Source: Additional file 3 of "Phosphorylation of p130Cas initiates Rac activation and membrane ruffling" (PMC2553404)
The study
The authors use the Functional Interaction Trap (FIT) to make a kinase act on one chosen substrate in living cells. A v-Src lacking its substrate-binding SH2 and SH3 domains and a substrate, here p130Cas, each carry one half of a matching leucine-zipper pair, so that they bind each other.

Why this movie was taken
It shows the FIT condition, for comparison with separate movies of SYF cells given GFP-actin only and of SYF cells with c-Src restored. SYF cells are mouse embryonic fibroblasts lacking the kinases Src, Yes and Fyn. The cell was transfected with GFP-actin (green), FIT-compatible p130Cas and FIT-compatible v-Src; only actin is visible. Single panel, one cell, live confocal imaging at 37°C in normal growth medium, 24 h after transfection. Five to six Z-slices, each about 0.6 µm thick, were combined. The methods give about 20 min of imaging per cell; the frame interval is not stated, and no clock or scale bar is visible in the supplied frames.

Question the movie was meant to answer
How do the cell edge and the actin cytoskeleton behave over time when v-Src is directed to p130Cas in these cells?

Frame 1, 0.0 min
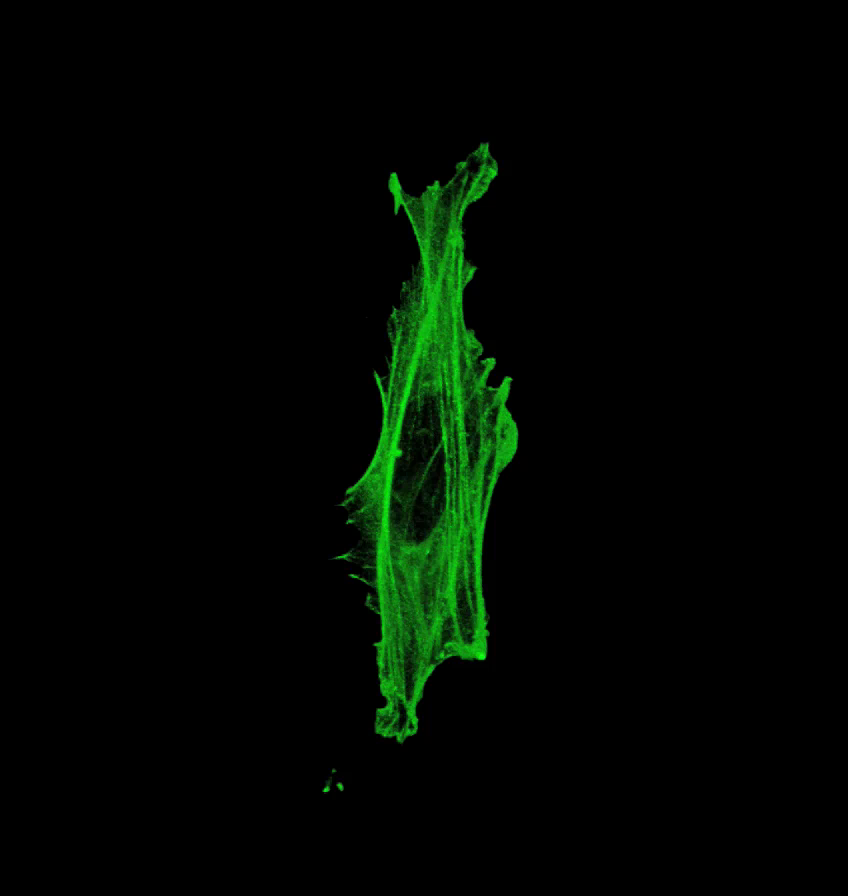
This fibroblast is shaped by two actin systems: contractile stress fibers, which pull on the substrate through focal adhesions, and branched actin at the edge, which pushes membrane outward as lamellipodia and ruffles. In other fibroblasts, Src-family kinases tune the balance at adhesions by phosphorylating p130Cas, which recruits Crk and DOCK180 to activate Rac and drive edge protrusion. SYF cells lack Src, Yes and Fyn, so that input is largely missing. Here the zipper pairs v-Src with p130Cas, and the movie asks whether phosphorylating this one substrate is enough to mobilise the edge. Only GFP-actin is visible, so kinase activity and Cas phosphorylation must be inferred.

The cell is elongated and under tension along its long axis. Thick parallel stress fibers run nearly end to end, flanking an actin-poor oval that is probably the nucleus, and its concave margins, one lined by an actin cable, span between anchored points. Protrusive actin is also present: short spikes project from one flank, while rounded, actin-rich lobes on the opposite flank and at both ends look like ruffles or small lamellipodia. Transfection was a day earlier, so this is probably an established state, not the onset of signalling. One frame cannot show which edges are advancing.

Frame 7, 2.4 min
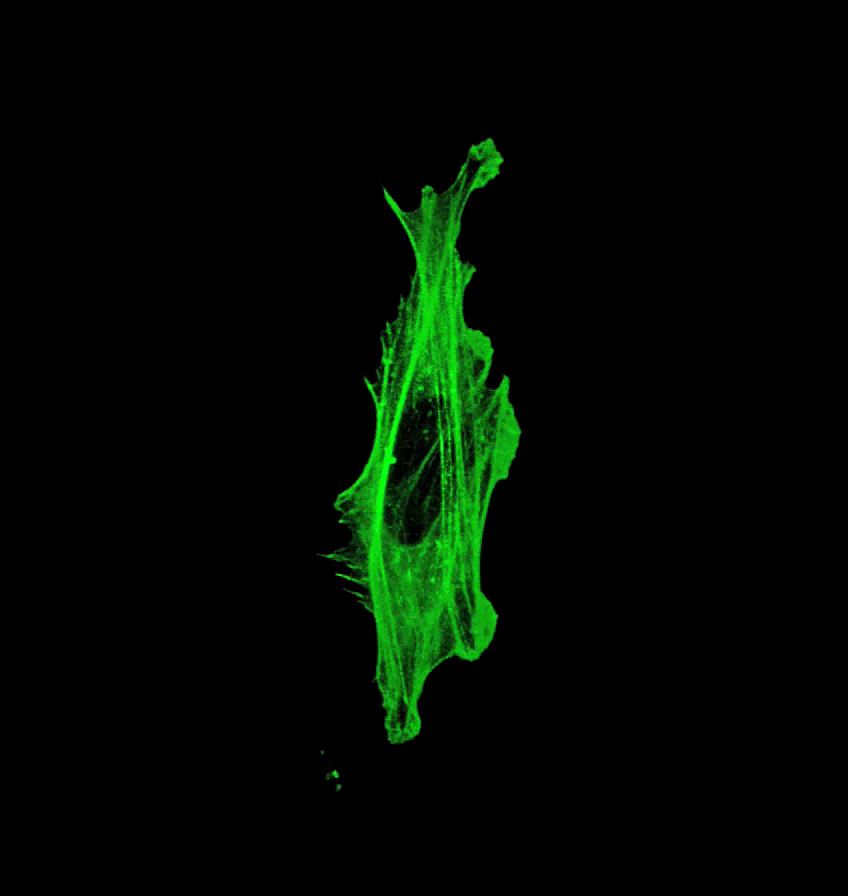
The cell is protruding on both flanks while its stress fibers keep their layout. On the flank carrying the rounded lobes, a jagged margin with a separate spike near the upper end of the nucleus fills in and becomes one actin-rich fan. At the lower corner, a blunt anchored point swells into a rounded lobe, and the existing lobe between them broadens. Such sheets probably form as Arp2/3-branched actin pushes the membrane forward between adhesion-anchored fibers, so the cell extends locally without releasing its long-axis tension.

The opposite flank also extends: its spikes lengthen and its margin moves outward by more than the slight sideways shift of the stress fibers. The ends differ. At the upper end, one process with a small club-shaped tip thins to a point, while the ruffled club beside it fills into a broad rounded sheet by about 2.0 min. The ruffled lower end narrows.

The whole cell, stable fibers included, dims until 0.8 min and then brightens, so intensity is not evidence of new polymerization.

Localized Rac activity downstream of phosphorylated Cas would fit, but basal SYF ruffling could contribute; the control movies are needed to separate them.

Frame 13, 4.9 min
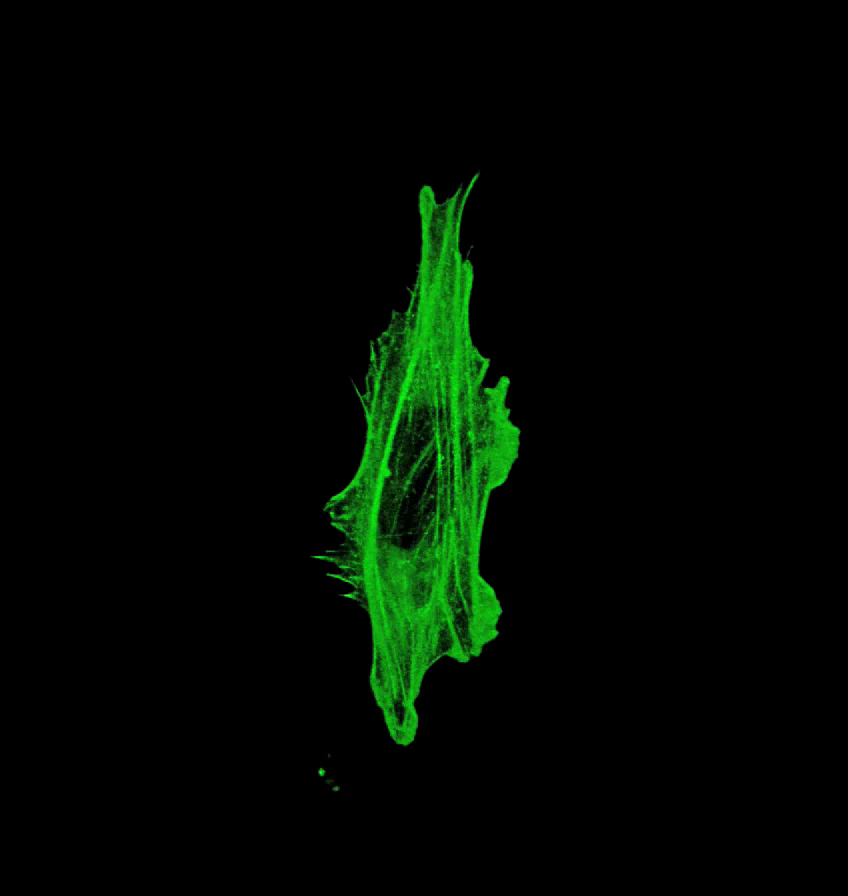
The cell is now giving up its upper end while both flanks hold or gain. The pointed process there first shortens, then within about half a minute collapses to a small spike beside the stalk, and it is almost gone by the end. That abrupt recoil suggests its adhesion released under tension. The ruffled club opposite shrinks differently, losing its sheet-like actin progressively through a spiky stage to a thin process, as if branched actin were lost faster than it was rebuilt while bundled actin remained. Together these shorten the cell by about 5%.

The long fibers respond lengthwise: a bright knob on the fiber flanking the nucleus slides steadily away from the shortening end. The fibers keep their pattern but probably slip or contract toward the cell body as the upper anchors fail.

Along the lobed flank, the fan near the upper end of the nucleus is drawn back to an angular margin, so it lasted only minutes; the middle and lower lobes persist with less smooth edges. The opposite, spiky flank gains more, its margin and spikes advancing beyond the fibers' sideways drift.

Src–Cas signalling could speed both Rac-driven extension and adhesion turnover, but retraction alone does not show this.

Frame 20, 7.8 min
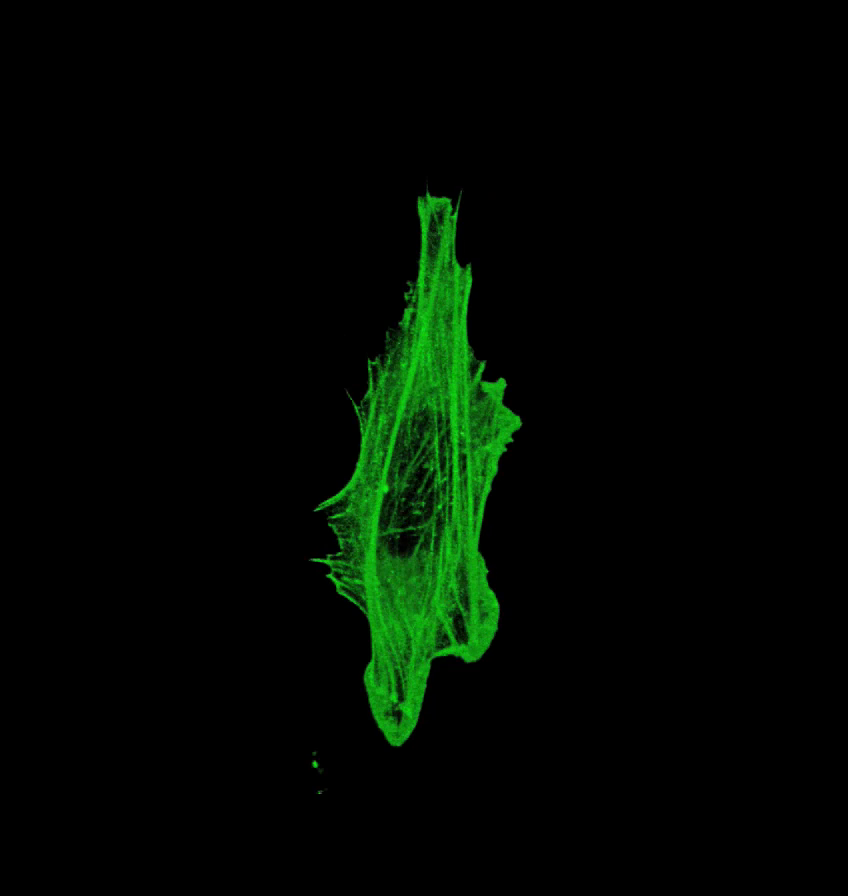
The cell is shifting its protrusion from one part of the edge to another rather than spreading everywhere. The lower end, which had narrowed earlier, now widens steadily into a smooth tongue with an actin-rich rim. The lower lobe on the protrusive flank also changes from a ragged to a rounded, continuous edge and pushes slightly past its corner. Both rims suggest renewed branched-actin assembly.

The middle lobe does the reverse: its smooth front becomes angular, then notched and spiky, and its lower part withdraws while a point persists higher up. Patchy loss of protrusive force or adhesion would leave such anchored spikes. The upper end keeps shortening, slowly now, as its club and thin process shrink to a blunt tip with fine spikes, probably retraction fibers.

The main stress fibers persist, but the knob on one of them keeps sliding toward the lower end, so the frame is still contracting or slipping lengthwise. New bundles also form over the nuclear region: fine oblique fibers multiply, and a transverse actin bar, barely visible at 4.9 min, spans the region by about 7 min. Shifting Rac activity at Cas-containing adhesions could explain the edge changes, but neither is visible here.

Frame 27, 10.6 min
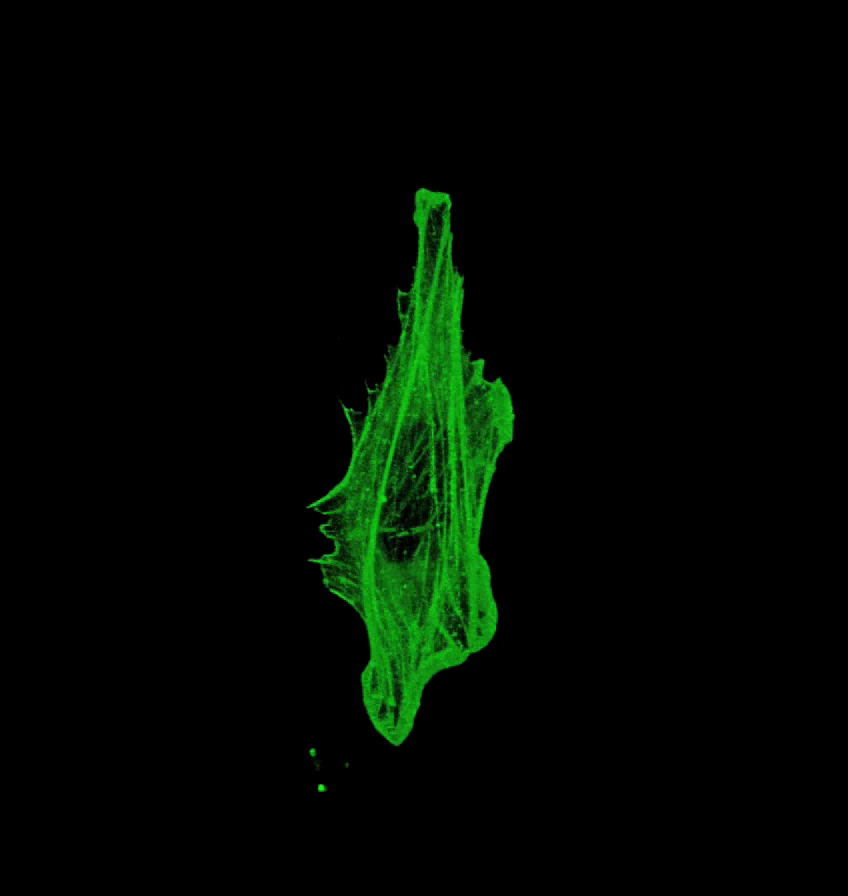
The cell is rebuilding protrusions where it had just lost them, so the middle lobe's withdrawal was a pause in a cycle. Its notched, spiky front fills in from above until a broad, actin-dense rim spans the gap by about 9.8 min, probably as Arp2/3-branched actin reassembles between the anchored points. Its upper corner then draws back into a notch beside a remaining spike, while the rest of the rim stays smooth.

A second protrusion forms where the cell edge curved inward between the lower lobe and the lower tongue. A band of actin spreads along this margin and softens the sharp corner, so branched actin can apparently push out an edge that had been held concave under tension. The opposite, spiky flank gains the most: its spikes stay, and the margin around them moves outward until this side has roughly doubled its extent since the start.

At the upper end, shortening has stopped: the fine spikes disappear and a small, actin-rich cap advances slightly. The knob on the flanking fiber stops sliding at about the same time, as expected if the new anchorage now bears the fibers' tension.

Repeated local bursts of Rac activity downstream of Cas would fit this cycling, but GFP-actin alone cannot separate them from Src-independent ruffling.

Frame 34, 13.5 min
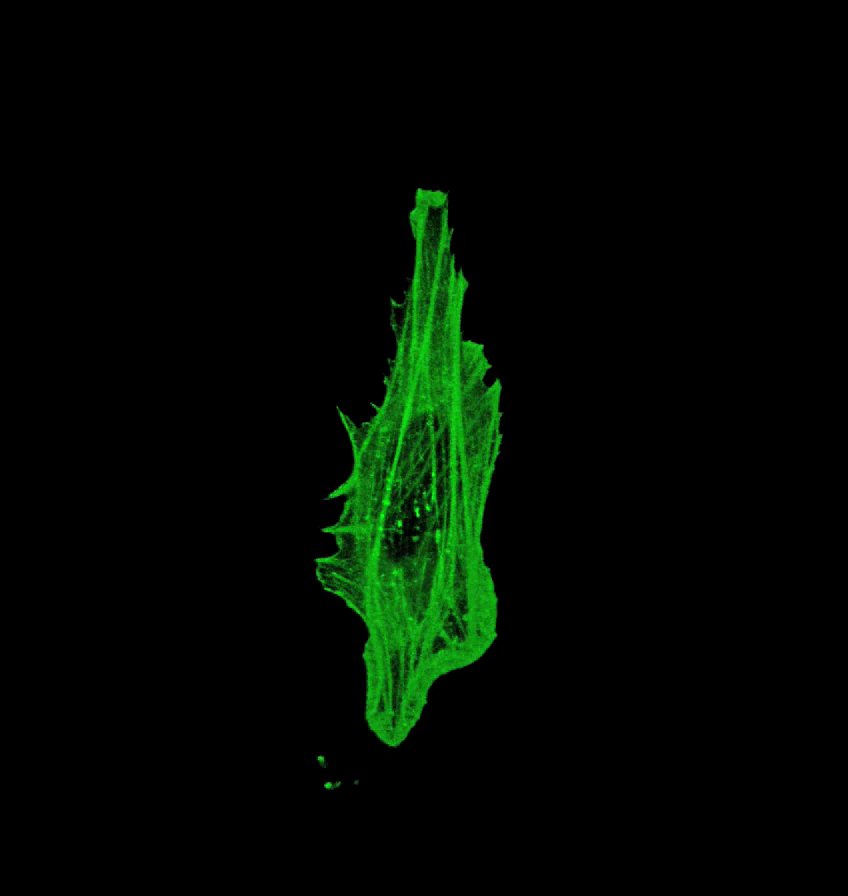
The cell is moving its protrusive activity along the lobed flank again while it loses anchorage on the spiky one. The middle lobe's rim frays after about 11 min and draws back to an angular margin with small spikes. Just above it, toward the upper end, a new actin-rich fan grows around the earlier spike. The lower concave margin roughens, then rebuilds a broad, smooth rim, and the upper tip hollows between two horns and refills. These reversals fit repeated cycles of branched-actin assembly and loss.

On the spiky flank, which had been widening, the largest spike holds until about 13.1 min, then shortens abruptly, suggesting its adhesion slipped or released under tension. The edge it held up falls back with it, and smaller spikes below it reduce to one.

Over the nuclear region, the transverse actin bar fades and is almost gone by 13.5 min. Small, faint puncta were already scattered there; at about 13 min a few become larger and much brighter. They could be actin on vesicles, fiber fragments or podosome-like assemblies; a focus shift could also contribute. The long stress fibers persist.

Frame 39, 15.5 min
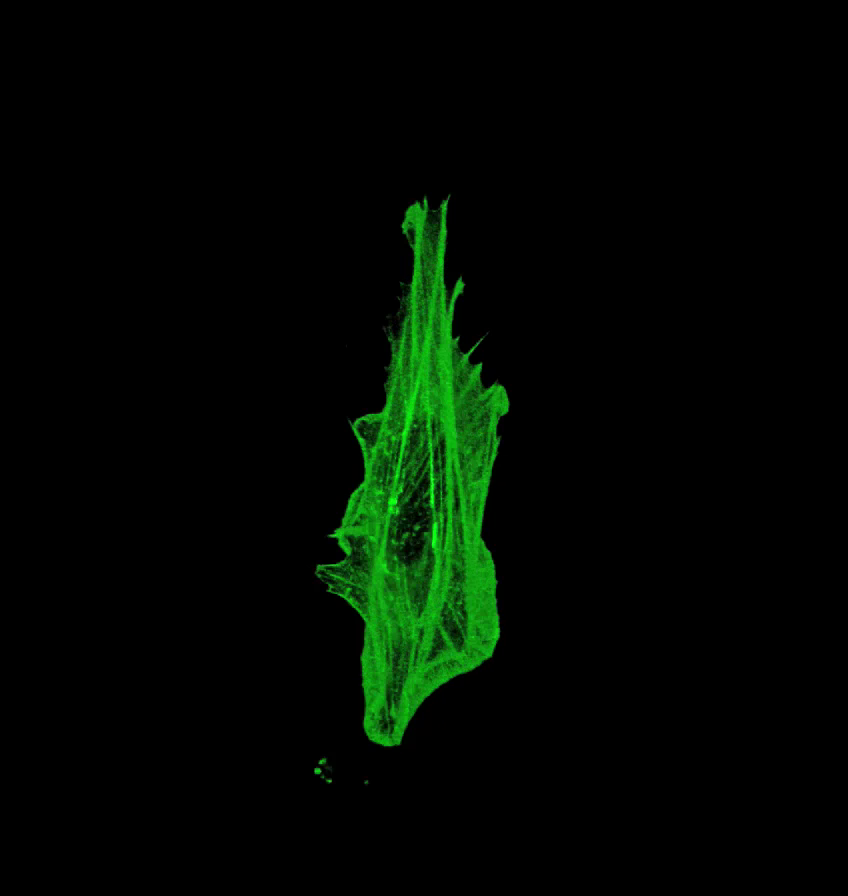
The spiky flank keeps retreating as its anchors fail, with only a small local repair. The large spike that had slipped is gone by about 13.9 min, and over the interval this flank loses about a fifth of its extent as the edge above and the fan of spikes below draw inward. In the gap left behind, a small bulge appears, then an actin-rich rim fills downward into a smooth margin that reaches the next, persistent spike at 15.5 min. It moves outward only slightly, and actin also thickens just below that spike. The upper spike becomes a webbed corner. Branched actin probably rebuilds an edge between remaining anchors here, but more slowly than tension pulls the flank in.

On the lobed flank, the new fan collapses by about 14.3 min, leaving spikes, one of which lengthens, while the angular corner below swells into a rounded ruffle. The upper end loses its actin cap and withdraws between two horns.

The puncta over the nuclear region dim, and a bright aggregate at its lower border comes and goes within about 1.5 min; such transience suggests mobile or short-lived actin, though focus could contribute. The main stress fibers persist. Src–Cas–Rac signalling remains an inference.

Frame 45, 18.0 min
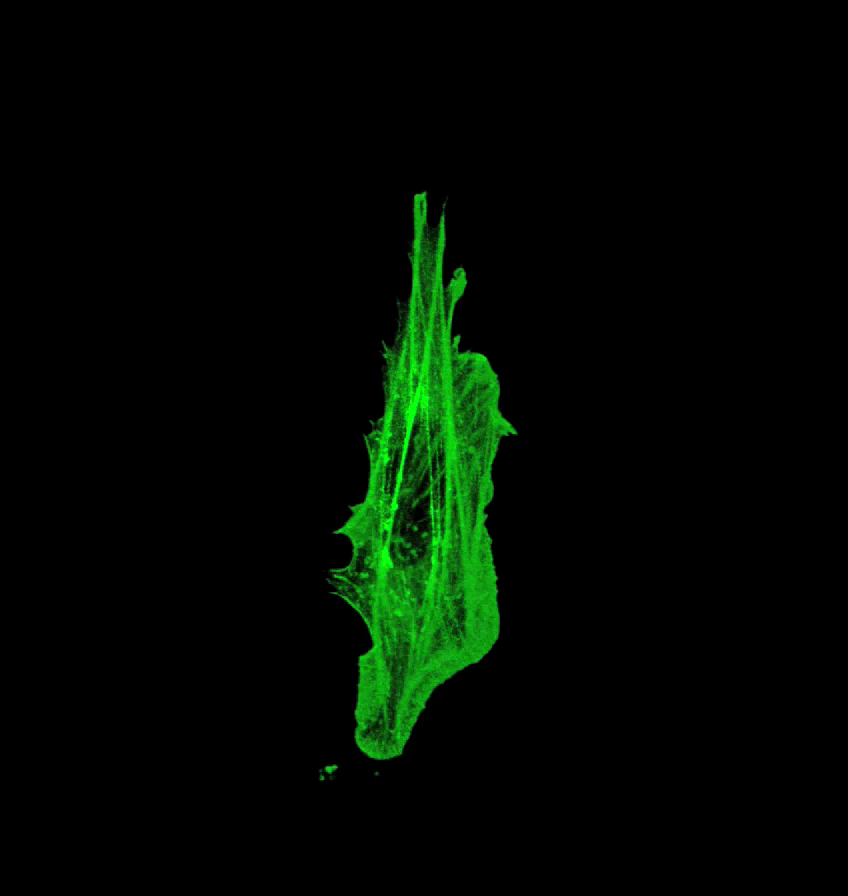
The cell switches protrusion back to the lobed flank and the lower tongue, while the spiky flank keeps retreating and loses nearly a third of its remaining extent. There, the rebuilt middle margin roughens by about 16.3 min and draws back to a triangular spike. The small actin-rich patch below it is lost too, leaving a concave arc between two anchors, and the webbed upper corner shrinks to spikes. Contractile tension probably bends the edge inward where branched actin is no longer pushing.

On the lobed flank, the spikes left by the collapsed fan persist until about 16.7 min, then actin webs the gaps and a broad, smooth fan forms by 18.0 min. The spikes thus seem to act as a scaffold for the renewed sheet. The ruffle below advances, then sharpens to a point after 17.1 min. The lower tongue advances and widens by almost half. Near the upper end, a thin process with a small ruffling tip stands off the stalk.

The two fibers flanking the nucleus brighten where they converge, more than the cell overall, so actin or tension may be concentrating there. Beads along them flicker without steady travel, and puncta persist over the nuclear region. Local Rac bursts would fit the edge cycling but remain unseen.

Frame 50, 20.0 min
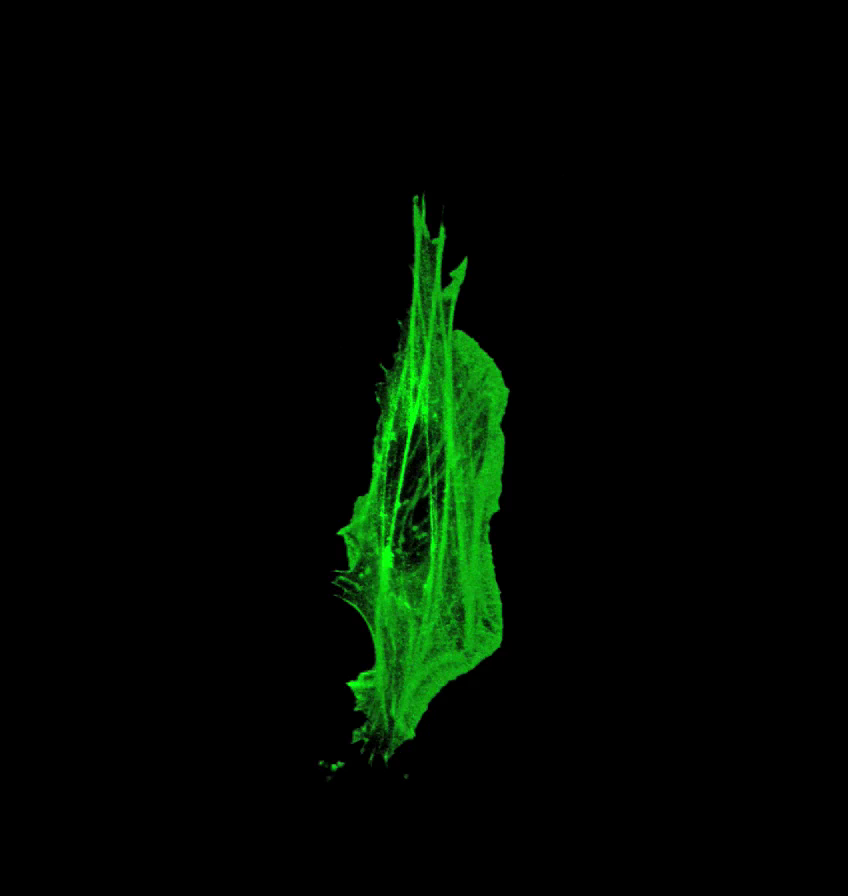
The cell ends the sequence with the protruding flank joined into one nearly continuous sheet while the lower tongue hollows out and frays. The upper fan extends toward the upper end, and a dense actin band spreads along the concave margin below it. As this edge moves outward, the pointed ruffle bends, shrinks and is absorbed by about 19.2 min, leaving a shallow notch. Branched actin is probably advancing laterally between neighbouring lobes as well as forward; the flank gains about 13% relative to the stress fibers.

The lower tongue thins before it fails. Its interior, already losing actin at 18.0 min, falls to about half that level by 18.8 min while the front is still advancing. Spikes then emerge at the tip, and by 20.0 min the front is ragged and back near its 18.0 min position, with bright folds on one side. This suggests lost sheet actin and weakened adhesion, with bundles left behind.

The long fibers and the lower spikes on the opposite flank persist, although that flank keeps shrinking slightly. Directed v-Src–Cas signalling is thus compatible with vigorous, shifting protrusion without loss of stress fibers, but causation rests on the control movies.

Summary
This fibroblast pairs a contractile frame of long stress fibers, under tension between adhesions, with a protrusive edge where actin, probably Arp2/3-branched, pushes out sheets. The main fibers persist throughout but are not still: as the upper end collapses from about 3 min, probably because adhesions released, a knob on one fiber slides lengthwise toward the lower end, by about 8% of the cell's length, and stops near 10 min when shortening stops. Both flanks extend early; the spiky one roughly doubles its extent by 10.6 min. From about 5 to 11 min the lower end widens into a tongue, the middle lobe withdraws to spikes and refills, and a transverse actin bar forms over the nuclear region. At about 13 min the bar fades, puncta brighten, and the spiky flank loses its largest spike; it then retreats to the end, with only brief local repair. Lobes on the other flank keep cycling, a fan has regrown by 18 min, and by 20 min they have merged into a nearly continuous sheet while the lower tongue hollows and frays. The cell ends about 5% shorter with nearly unchanged area: it has moved area from one flank and the upper end to the other flank and the lower end.

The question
The movie answers the descriptive question clearly: under the FIT condition the edge repeatedly protrudes, ruffles and retracts at shifting sites, while long stress fibers remain (compare 0.0, 4.9, 10.6, 15.5 and 20.0 min). Gain and loss nearly balance, each about 5% of cell area per five frames. In the companion movies, the SYF cell with GFP-actin only gains about 1.6% and loses 2.4%, and the cell with c-Src restored turns over about 8% each way. The FIT cell is therefore more active than the Src-deficient cell and less than the c-Src cell. This supports, but does not prove, that v-Src directed to Cas mobilises the edge: it is one cell per condition, the frame intervals are unstated and assumed equal, and no kinase activity, Cas phosphorylation or Rac is visible. In Cas-null fibroblasts, restoring Cas raised leading-edge protrusion rates by about 30% [PMC2956669].

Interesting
1. Retracting sheets leave spikes, and later sheets fill the gaps between them (middle lobe, 7.8–9.8 min; upper fan, 15.5–18.0 min). Residual adhesions may guide regrowth. I am moderately confident of the pattern but not of the cause. Imaging labelled paxillin with actin would test whether adhesions persist at spikes.

2. Separate lobes merge into one sheet facing sideways to the stress fibers, as the opposite flank retreats. The cell may be reorienting its polarity, or its lobes may have coincided by chance. The merger and the opposite retreat are clear; repolarization is a guess. Longer tracking with a Rac biosensor, across many cells, would distinguish these.

3. Faint actin puncta over the nuclear region, present early, become larger and brighter at about 13 min, and the flanking fibers later brighten. The puncta could be podosome-like structures (known in v-Src-expressing fibroblasts [PMC3857171]), actin on vesicles or fiber fragments. Confidence is low, since focus may contribute. Full Z-stacks with cortactin and a membrane marker, plus a matrix-degradation assay, would separate them.

